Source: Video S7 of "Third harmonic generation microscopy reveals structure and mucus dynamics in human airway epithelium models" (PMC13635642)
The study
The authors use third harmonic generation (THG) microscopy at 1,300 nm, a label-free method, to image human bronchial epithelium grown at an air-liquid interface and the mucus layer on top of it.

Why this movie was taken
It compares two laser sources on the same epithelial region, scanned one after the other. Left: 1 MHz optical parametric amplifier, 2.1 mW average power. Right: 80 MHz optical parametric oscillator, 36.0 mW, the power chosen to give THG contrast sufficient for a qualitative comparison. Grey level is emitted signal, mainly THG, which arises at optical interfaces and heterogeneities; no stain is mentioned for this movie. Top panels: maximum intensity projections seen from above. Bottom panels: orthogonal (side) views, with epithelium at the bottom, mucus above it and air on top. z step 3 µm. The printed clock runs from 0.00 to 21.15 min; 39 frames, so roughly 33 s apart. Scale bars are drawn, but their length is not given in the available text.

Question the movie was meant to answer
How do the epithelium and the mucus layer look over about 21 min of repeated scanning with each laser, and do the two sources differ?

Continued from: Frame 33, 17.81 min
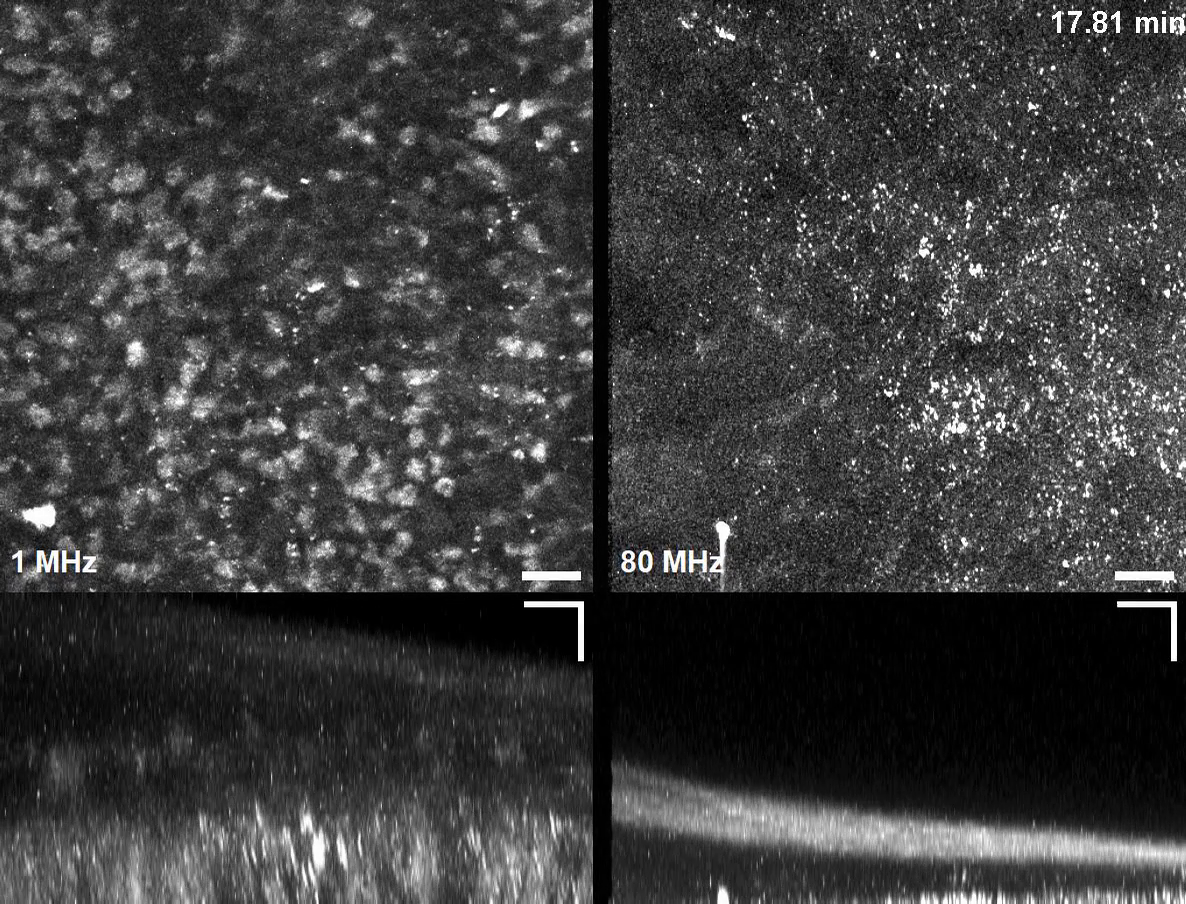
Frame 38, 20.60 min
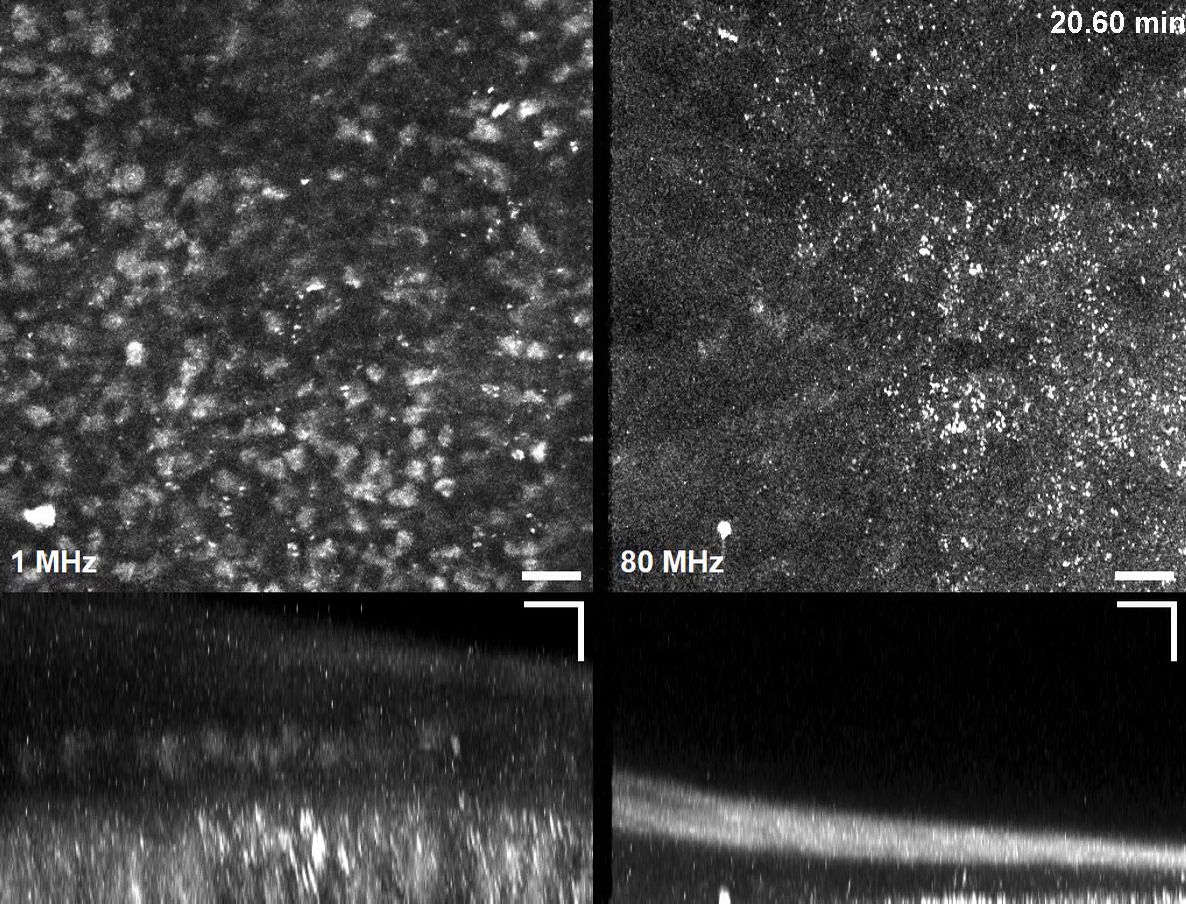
Under 1 MHz scanning, the mucus flow continues and a fresh train of clumps enters from the thick side, so their earlier scarcity reflected patchy gel, not failing transport. The clumps are faint and hard to match, but probably move one to two scale-bar lengths toward the thinner end. They lie in a narrow layer more nearly parallel to the epithelium than to the sloping air surface. That fits gel carried along by ciliated cells, although layering in the secreted mucus could do the same. Gel depth hardly changes, and the cells keep their places and texture after about 20 min.

Under 80 MHz scanning, the air surface sinks slightly on the thick side and barely at the thin end, so any water loss or outflow is now slow. Puncta again become sparser while the main clusters persist. Only the uppermost epithelium remains in the sampled volume, so this cannot show whether those cells are damaged. The contrast fits heating at the higher average power, but sequential scans cannot exclude ordinary drying.

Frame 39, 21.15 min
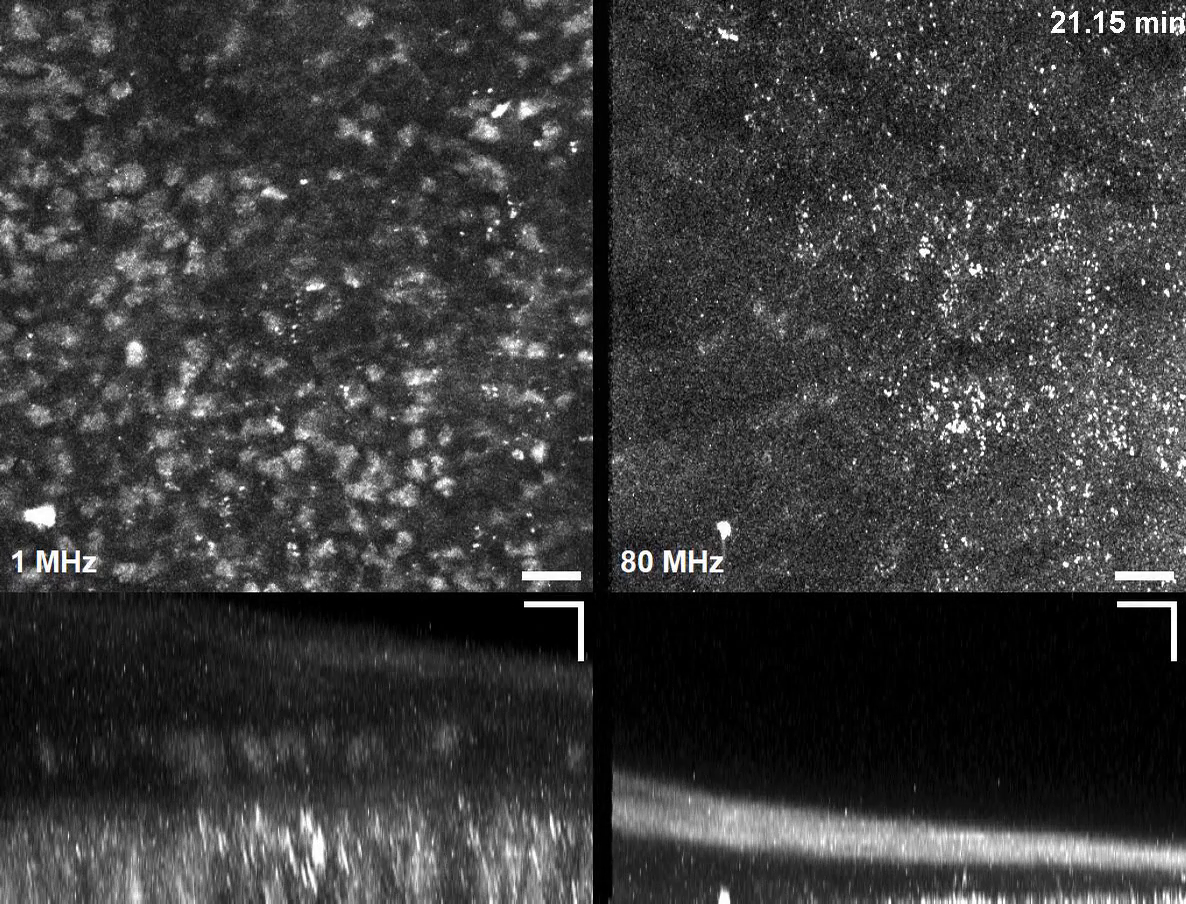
Under 1 MHz scanning, the lower mucus gel is still being carried as a coherent raft over stationary cells. About five neighbouring clumps advance together toward the thinner end by roughly half a scale-bar length in this single 33 s step, keeping their spacing and relative heights, while a further faint clump appears on the thick side. This step is a little faster than those just before it, and several times the opening pace of the lower gel. The air surface and gel depth barely change in this step. Ciliary drive remains plausible, though neither cilia nor their beat is resolved.

Under 80 MHz scanning, neither the mucus depth nor the remaining puncta change beyond flicker, so drying is now too slow to see in one step, and the gel stays fixed relative to the cells.

At the end, the 1 MHz tissue keeps its texture beneath a flowing mucus layer that is slightly deeper than at the start, whereas the 80 MHz series ends with a thin, concentrated, still layer over sunken tissue that has contracted sideways. Heating may explain this, but the comparison does not prove it.

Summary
In airway cultures like this one, secretory cells release mucins that swell into a gel. Ion and water transport hydrates the gel, and beating cilia move it. Under 1 MHz scanning, the epithelium kept its cell-sized patches and position from 0.00 to 21.15 min, dimming by about 15% by 4.45 min and then holding. Mucus clumps were carried over it toward the thinner end. The lower gel sped up from about a tenth of a scale bar per step to nearly half a bar at about 12–14 min, then ran at about a third. One high clump moved much faster early on, but from about 7 min the upper and lower gel moved at similar speeds. The gel deepened slightly, by about 6% on the thick side and nearly a fifth at the thin end.

Under 80 MHz scanning, the mucus thinned quickly until about 4.5 min, then slowly, and was almost steady by 21 min. It lost roughly 40% of its apparent depth on the thick side and about half at the thin end, and was not visibly carried past the cells. Its upper band brightened, probably as mucin concentrated. Epithelial puncta rose about 3.5-fold by 7–10 min, then became sparser as the tissue sank out of the sampled volume. The tissue also contracted sideways. Water loss is the likeliest cause of thinning; outflow along the section is not seen, but flow across it would be hidden.

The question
The movie shows that the two series clearly differ. Comparing 0.00 with 21.15 min, the 1 MHz epithelium looks stable beneath deep, moving mucus, whereas the 80 MHz mucus becomes thin, bright and still, and the epithelium sinks and contracts. The change is already strong at 4.45 min and continues at 12.25 and 17.81 min.

The authors' companion brightfield Video S8, taken after 80 MHz scanning and probably of this region, adds the functional result. Cilia are still throughout the scanned square, about 200 µm wide, and in a surrounding disc about 330 µm across, while cilia just outside still flicker. Arrest beyond the scanned field suggests spreading heat or drying more than focal pulse damage. It also suggests that the 1 MHz series, with its moving mucus, came first.

The cause is not proved. Absorption heating at 36 mW, against 2.1 mW, fits well, but there is one region, no unscanned THG control, and Video S8 has no before view. Brain tissue showed no response to 20 min at 100 mW and 1,320 nm (PMC7028383), although a thin culture without blood flow may cool less well. Unchanged texture does not prove that the 1 MHz cells are unharmed.

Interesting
1. *Mucus moved over the 1 MHz tissue but not over the 80 MHz tissue, although the surface slopes began similar.* The 1 MHz flow also sped up severalfold while its surface slope did not steepen. Both favour ciliary drive over runoff, and Video S8 supports it. Confidence is moderate, because the drier gel would also resist flow, and the two side views seem to pass through different parts of the tissue. Film ciliary beating before, during and after each laser, and inhibit it reversibly.

2. *Under 80 MHz scanning, the pale lower gel lost most of the depth.* It lost about 60% of its thickness at mid-field, while the bright upper band narrowed by about a quarter there and hardly at all on the thick side. The mucus may have two layers, a cohesive mucin- or lipid-rich skin over wetter gel. I am confident of the pattern, not the composition. Stain mucins and lipids, and repeat in saturated humidity.

3. *Under 80 MHz scanning, the tissue sheet shortened by roughly 13% along the slope and 8% across it, mostly by 12 min, as puncta multiplied.* The shift was graded, from about one scale bar on the thick side to almost nothing opposite, so it is not simple drift. Cells may be shrinking or coagulating while vacuoles or condensates form. Confidence is moderate for the contraction and low for its cause, since thinner mucus also changes focus. Use deeper stacks, membrane fiducials, viability and lipid dyes, and a power series.

